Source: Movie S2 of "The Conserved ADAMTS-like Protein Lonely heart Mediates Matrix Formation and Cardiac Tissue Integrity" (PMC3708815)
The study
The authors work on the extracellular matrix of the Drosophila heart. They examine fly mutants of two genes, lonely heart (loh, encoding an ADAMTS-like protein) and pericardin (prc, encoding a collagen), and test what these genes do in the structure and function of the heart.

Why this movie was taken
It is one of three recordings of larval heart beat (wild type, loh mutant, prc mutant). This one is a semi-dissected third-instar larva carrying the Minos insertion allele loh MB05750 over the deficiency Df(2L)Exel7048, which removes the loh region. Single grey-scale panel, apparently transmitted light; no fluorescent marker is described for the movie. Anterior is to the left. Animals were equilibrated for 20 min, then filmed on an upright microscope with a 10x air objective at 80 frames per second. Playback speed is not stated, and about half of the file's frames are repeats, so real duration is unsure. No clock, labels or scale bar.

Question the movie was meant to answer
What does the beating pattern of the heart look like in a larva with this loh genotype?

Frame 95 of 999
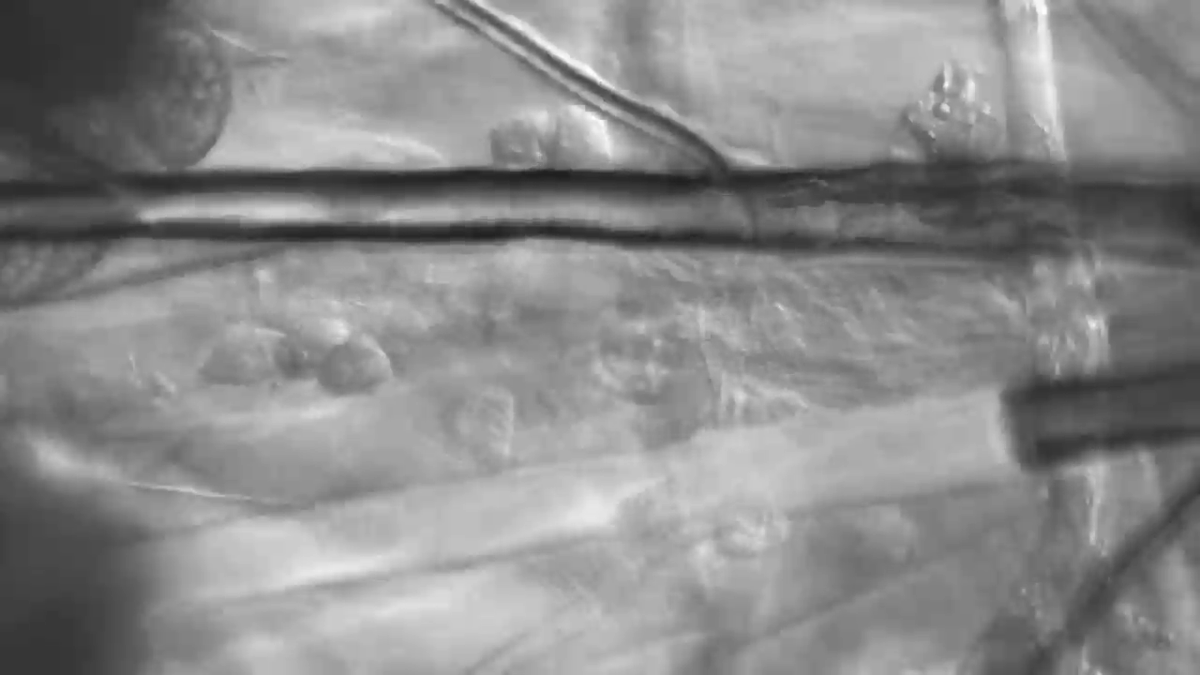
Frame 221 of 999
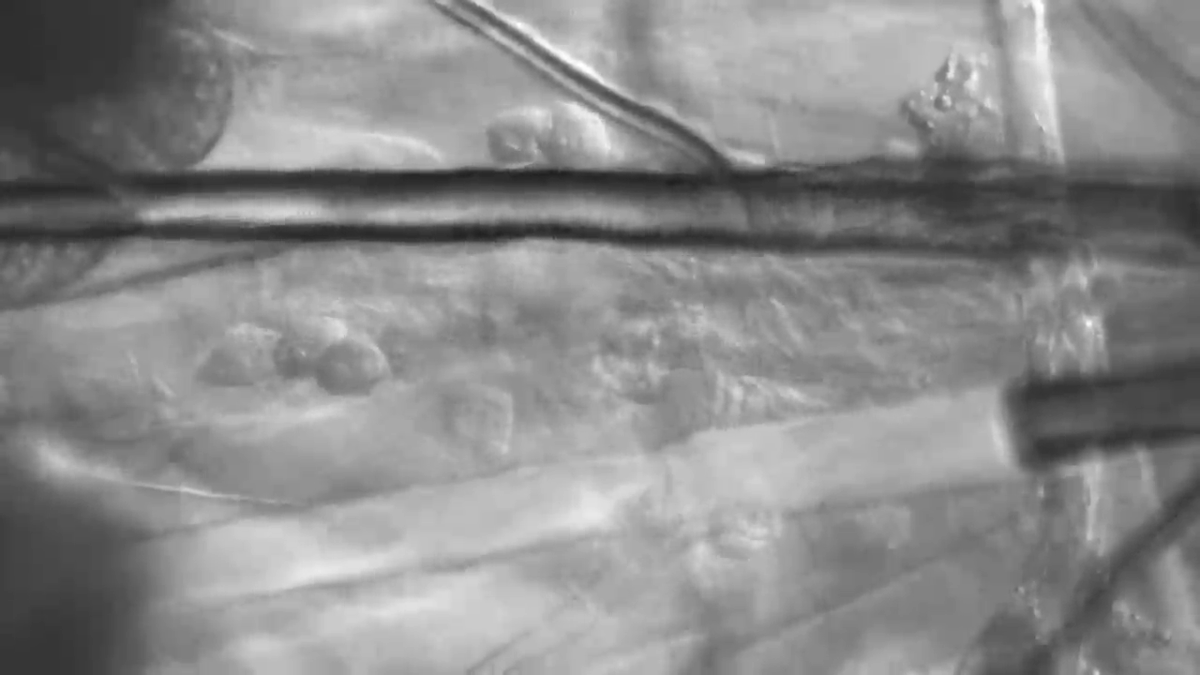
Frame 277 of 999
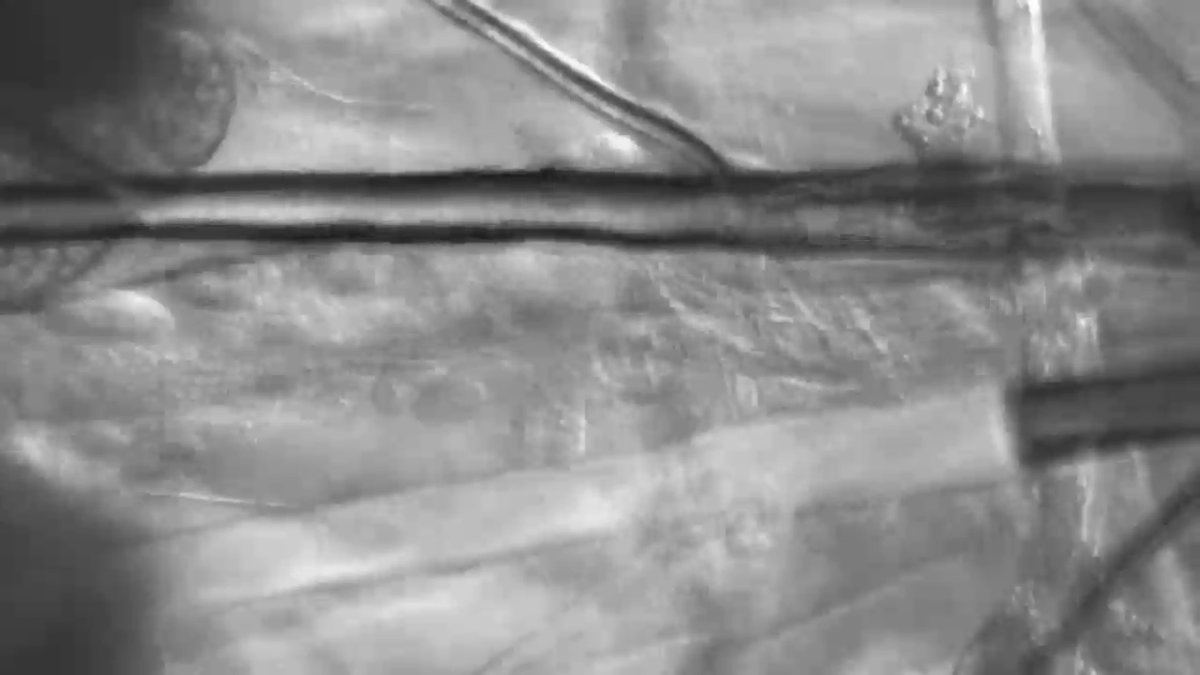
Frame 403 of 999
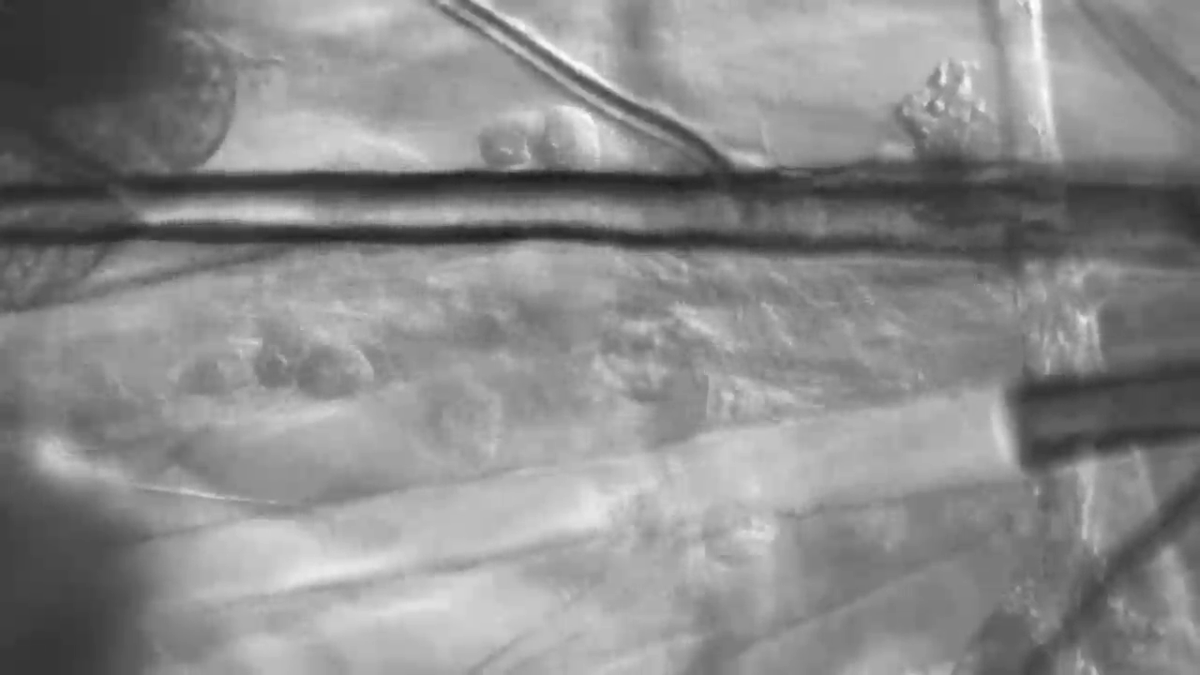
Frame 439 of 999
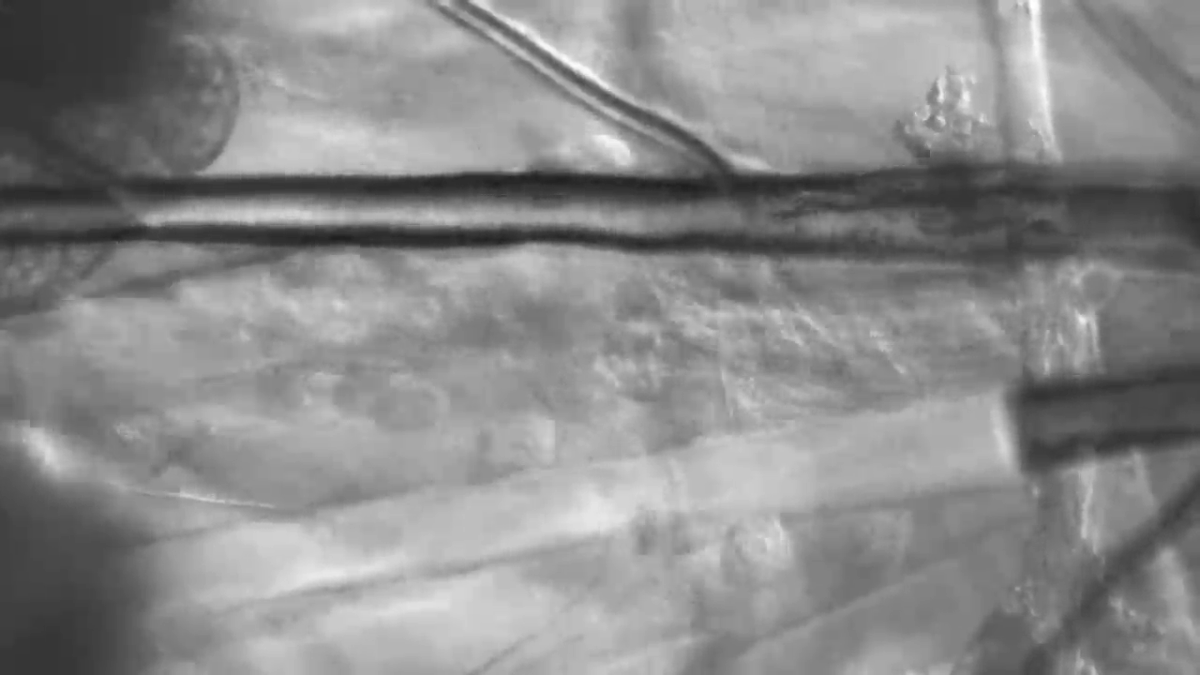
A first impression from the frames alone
The place where the tissue lands after recoil moves posteriorly by over half a cell's width, before the beat clearly slows. Seen: at matched phases soon after a pull, the cluster lies clearly more anterior at 86, 115, 257, 286, 400 and 428 than at 571, 599, 941, 970 and 999. By eye the difference is roughly half to two thirds of the largest cell's width. The tracheal side-branch junction moves far less. Late in the rest (143, 172 and 221 against 713, 827 and 856) the positions differ much less, so the change is mainly in how far the quick recoil goes. It is present by 571, while the first long beat interval comes only after 693. The earlier notes call the rest positions comparable because they did not match phase. Inference: the fast elastic part of recoil may be weakening, or matrix or alary muscle may be creeping under repeated load. That would be relevant to a matrix mutant. A settling dissection, a change in body tension or a depth change could look the same.

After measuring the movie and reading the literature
Mutant larval heart abruptly loses its forward swing
In a recording of one fly larva lacking the matrix protein Lonely heart, tissue swung forward past rest after 17 of the first 20 backward pulls of the heart but after none of the next 18; the cause is untested.

What cannot be tested comes first. There is one loh larva and one switch, the anterior heart is out of view, and there is no electrical or calcium signal. The cause is therefore open.

The reader saw the nephrocyte-like cluster land further posterior after pulls later in the movie. Tracking confirms it: x = 205 in beats 1-20 against 245 in beats 21-39, about 0.6 of the largest cell, while trachea landmarks move 2-5 px. Trunk-corrected troughs do not overlap (182-214 against 220-254). Neighbouring cells shift the same way by 9-26 px; the posterior strands by only 3 px, and one unstable patch moves slightly the other way.

The form of the change differs from the description. Early, each backward pull is usually followed by a fast forward swing past rest and a drift back: the rebound exceeds 10 px in 17 of 20 beats. From the pull at frame 487 it does so in 0 of 18. The landing place moves from 196 to 233 px between pulls 463 and 487. Pull reach, roughly measured, is unchanged, and pre-pull position does not differ detectably (p = 0.3). Late beats with ordinary intervals are already shifted.

Several measurements weaken a clean switch. Early beats 321, 417 and 441 rebound only 4-6 px. Landing keeps moving posteriorly after the step (rho 0.61, p 0.006). The mid-interval position also shifts (p = 0.04). Some creep may be added, but gradual weakening of recoil does not explain the one-beat change, so the reader's explanation is not supported as the main cause.

In the wild type, tissue swings back and then forward past rest in 47 of 47 beats, with a steady trough, though by only about 8 px. In prc, 0 of 10 large pulls is followed by a fast overshoot of more than 10 px, and slow anterior excursions occur separately. This suggests that the forward phase is an active pull by a more anterior part of the heart, which stopped being recruited (inferred, about 40%). A slipped or torn attachment is the main rival (about 27%); none was seen in frames sampled from 441-531.

The paper reports movement along the posterior-anterior axis and loss of systole and diastole, not this change; Figs 2 and 3 have no beat traces. The nearest other paper links Loh and Prc to contraction direction in infected mosquitoes. What remains new is the beat-to-beat loss of the forward phase in this one recording: a measured lead, not a shown property of loh mutants.

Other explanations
1) Abrupt mechanical change (a fibre, alary muscle or pericardial attachment slips or tears between 463 and 487): fits the step, the local extent and known detachment in loh; no tear seen in sampled frames 441-531; late returns to 212-217 are awkward for it. About 27%. 2) Weakening elastic recoil or matrix creep (first reader): fits the slow late trend and the mid-interval shift; does not predict a one-beat step or a loss of overshoot with pre-pull rest little changed. About 13% as the main cause. 3) Settling preparation, body-wall or gut movement: trunk cut drifts about 8 px smoothly with no step, too small; deep movement not excluded. About 15%. 4) Focus or codec artefact: cell appearance changes with position and compression blocks lag, but kymographs, the matched-phase montage and other cells agree over 18 beats. About 5%. Reversal of wave direction cannot be tested in this field and is counted in the best explanation.

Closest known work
Nearest, opened in passages: PMC3708815, same movie: axial instead of systolic/diastolic motion. Left as new: two phases within the beat and the abrupt loss of one of them in this recording. PMC13542457 (opened in passages): in mosquitoes, silencing Loh/Prc alters the share of anterograde contractions in infected animals and not in uninfected ones; same genes and contraction direction, but whole-animal rates, no tissue recoil, no switch within a recording. PMC10822924 (opened in passages): alary muscles are highly deformable, possibly elastic; cites detachment and lumen collapse on Prc loss; supports the mechanical rivals. PMC5936059 (opened in passages): prc alleles, loss of the alary muscle-nephrocyte-heart connection once beating starts; no recoil data in the passage returned. PMC12373202: opening of the abstract only, not opened. Search on conduction or wave propagation in the larval heart returned nothing relevant; the literature check is limited.

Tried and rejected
A first tracking run gave no output and was replaced by a half-resolution version. Tested and set aside as the main cause: whole-field drift (2-5 px); longer preceding interval (over the whole movie landing does correlate with it, rho 0.58, p 1e-4, but within late beats rho 0.21, p 0.41, and short-interval late beats are already shifted); larger pull (559 vs 561, noisy); suspected codec refresh. Resting shift: pre-pull p 0.3, but mid-interval p 0.04, so not fully excluded. Gradual slip of one anterior event from after to before the pull: the time of the anterior extreme mostly jumps from about +8 to about +18-28 frames, with some late beats at +6 to +14, so a slip was not adopted. A pre-pull anterior ramp in late beats is only suggestive (-3.7 vs +0.7 px, p 0.056). Debris and 'af' tracks were unstable. Some prc template tracks failed and were replaced by a kymograph correlation, unreliable at pull peaks.

